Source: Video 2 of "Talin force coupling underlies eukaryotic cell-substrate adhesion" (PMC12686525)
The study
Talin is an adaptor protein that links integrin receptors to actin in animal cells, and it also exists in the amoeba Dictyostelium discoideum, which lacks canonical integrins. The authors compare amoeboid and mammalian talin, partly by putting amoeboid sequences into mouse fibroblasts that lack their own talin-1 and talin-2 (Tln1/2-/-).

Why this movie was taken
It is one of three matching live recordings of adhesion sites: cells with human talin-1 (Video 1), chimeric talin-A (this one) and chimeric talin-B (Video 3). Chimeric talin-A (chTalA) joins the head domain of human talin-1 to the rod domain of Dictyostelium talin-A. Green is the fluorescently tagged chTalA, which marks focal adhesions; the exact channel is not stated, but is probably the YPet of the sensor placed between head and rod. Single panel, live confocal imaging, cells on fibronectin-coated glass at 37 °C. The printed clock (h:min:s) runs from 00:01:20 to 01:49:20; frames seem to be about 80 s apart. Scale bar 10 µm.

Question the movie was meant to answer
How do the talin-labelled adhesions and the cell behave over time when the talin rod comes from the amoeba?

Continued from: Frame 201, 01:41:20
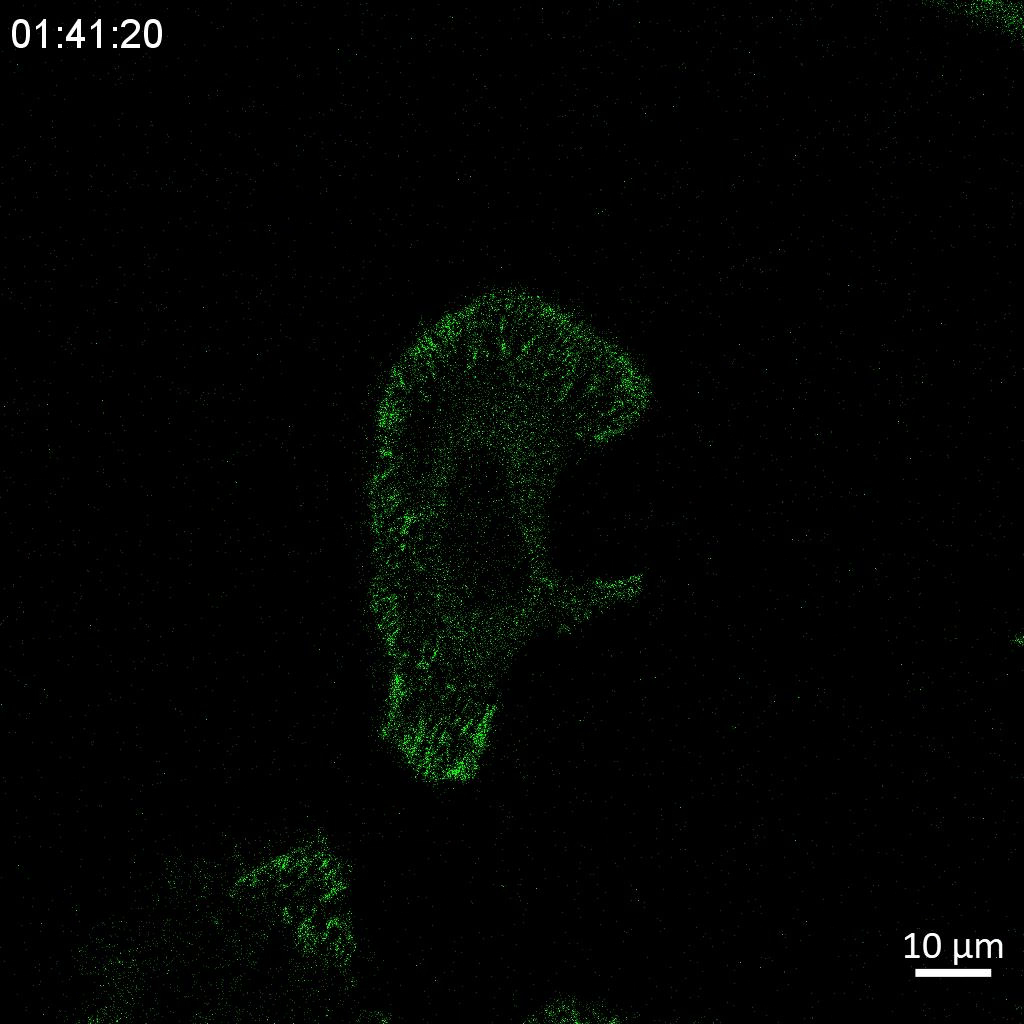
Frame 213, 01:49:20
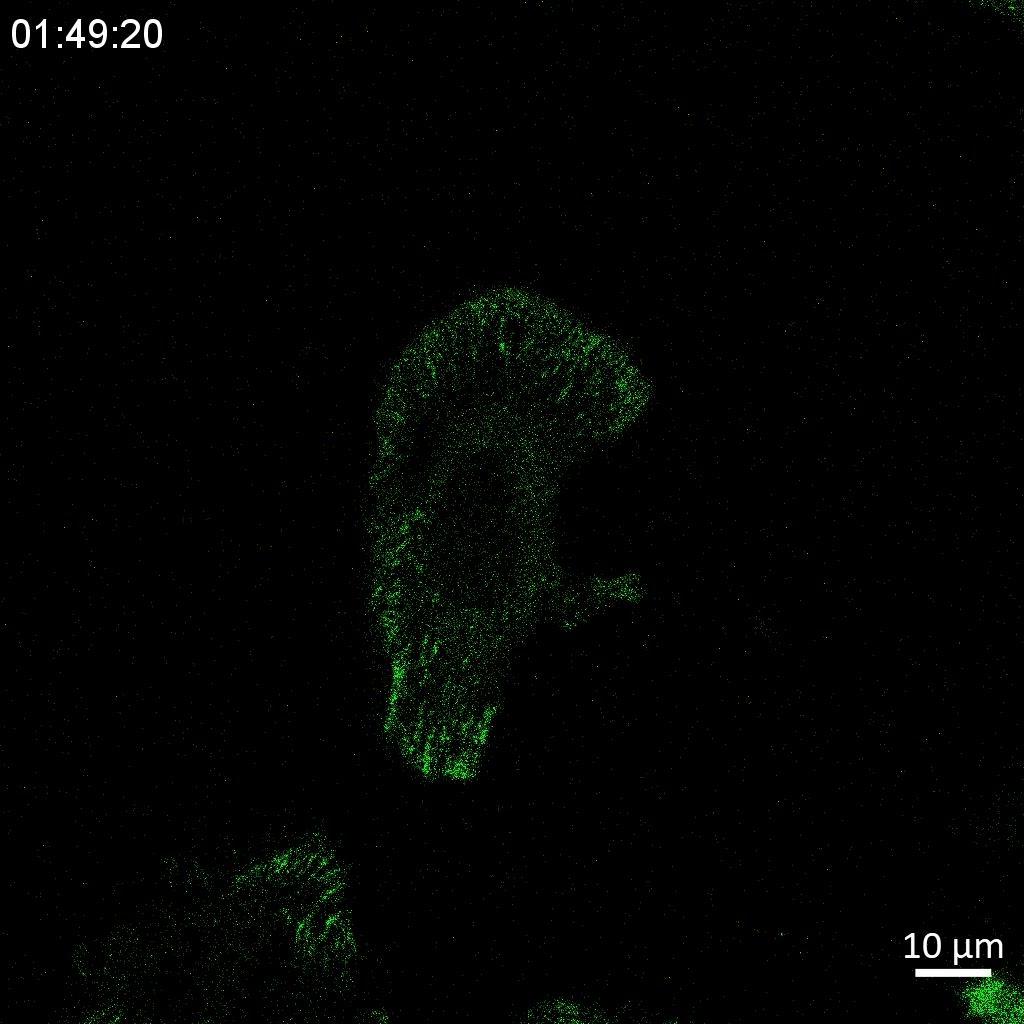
The cell ends the recording still anchored in the same place, while reworking its grip on either side of the concave flank. The arm's tip changes from a slanted point into a blunt pad roughly 4 µm wide, mostly after 01:44, and its single edge-hugging chTalA streak becomes several diffuse patches. The tip does not retract, so this probably reflects small local spreading and redistribution of adhesions rather than release. The arm behind it dims, perhaps as it thins or lifts from the confocal plane, and the flank between arm and lobe creeps outward by about 1 µm more, as if tension were easing.

Across the gap, the recently formed chTalA site on the right lobe's underside is still strong at 01:44, then fades and is nearly lost by 01:47. It assembled and disassembled within about 15 minutes, the shortest full adhesion cycle seen clearly in this cell. The edge there moves little as it goes.

The narrow end keeps its parallel streaks, and radial streaks persist behind the unmoving convex edge. Over 108 minutes, the chimera has supported both durable adhesions and local turnover, without net migration of this cell; one cell alone cannot show whether the amoeboid rod limits movement.

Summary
Integrins grip the fibronectin; the chimera's human talin head engages them, and its amoeboid rod must pass the load to actin. With chTalA as their only intended talin, these fibroblasts spread, polarise and form peripheral adhesions. The central cell begins (00:01:20) with a nearly continuous chTalA belt along its convex edge and radial streaks behind it. Streaks persist for tens of minutes, while clusters on the rim brighten and fade, often at places used before. On the concave flank, one small adhesion weakens from about 49 minutes. The edge pulls away from it between 56 and 67 minutes, stranding a remnant that is gone by 01:08. The edge eases back, then retracts by another 2–3 µm from 01:17 to 01:29, while a neighbouring anchor holds as the tip of an arm and the nuclear zone narrows. Late in the movie the narrow end spreads locally, and a site on the right lobe assembles and disappears within about 15 minutes (01:32–01:47). General dimming is partly probable bleaching. The central cell never migrates, whereas an upper neighbour withdraws its corner from view by about 01:29.

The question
With the amoeboid rod, adhesions form and bear enough load to hold the cell, but most are let go slowly. About 80–85% of chTalA sites are still marked 30 minutes later. In the matched talin-1 recording this is about 60% while that cell also stays put, falling to about 20% once it moves; in the talin-B recording it is about 45–55%. Over about 105 minutes this cell keeps about 90% of its starting footprint and gains almost no new area, whereas the talin-1 cell sheds adhesions, shifts its centre by more than 10 µm and replaces about a third of its area. This fits the authors' label of improper disassembly, but disassembly is not absent: the concave-flank site and the late lobe site both disappear (compare 00:28:00, 00:57:20 and 01:26:40). Changes in the talin rod can by themselves stabilise adhesions: in talin-null cells, deleting the mammalian R2R3 bundles slows talin turnover (PMC4686655). One cell per condition cannot show what is typical, and force and molecular exchange are not measured.

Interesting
First, the concave flank releases in steps: its adhesion weakens for several minutes before the edge moves, the edge pulls off and leaves a remnant outside the cell, recoils slightly, then retracts again ten minutes later as the nuclear zone narrows. The order is fairly certain, the cause is not. Laser-cutting single adhesions, with myosin and membrane imaging, would separate weak anchorage from rising contractility.

Second, chTalA clusters on the convex rim fade and return at the same few places. Favoured adhesion sites, local ruffling or deposited matrix could all explain this; confidence is moderate for the recurrence and low for the cause. Fast TIRF imaging with membrane, actin and paxillin markers would separate them.

Third, the adhesions stay mostly near the edge, whereas the talin-1 cell also starts with short central ones. The amoeboid rod may limit inward maturation, but shape, time since plating or expression could explain it equally well. Confidence is low. Tensin and α5 integrin staining in many matched talin-1 and chTalA cells would test it.

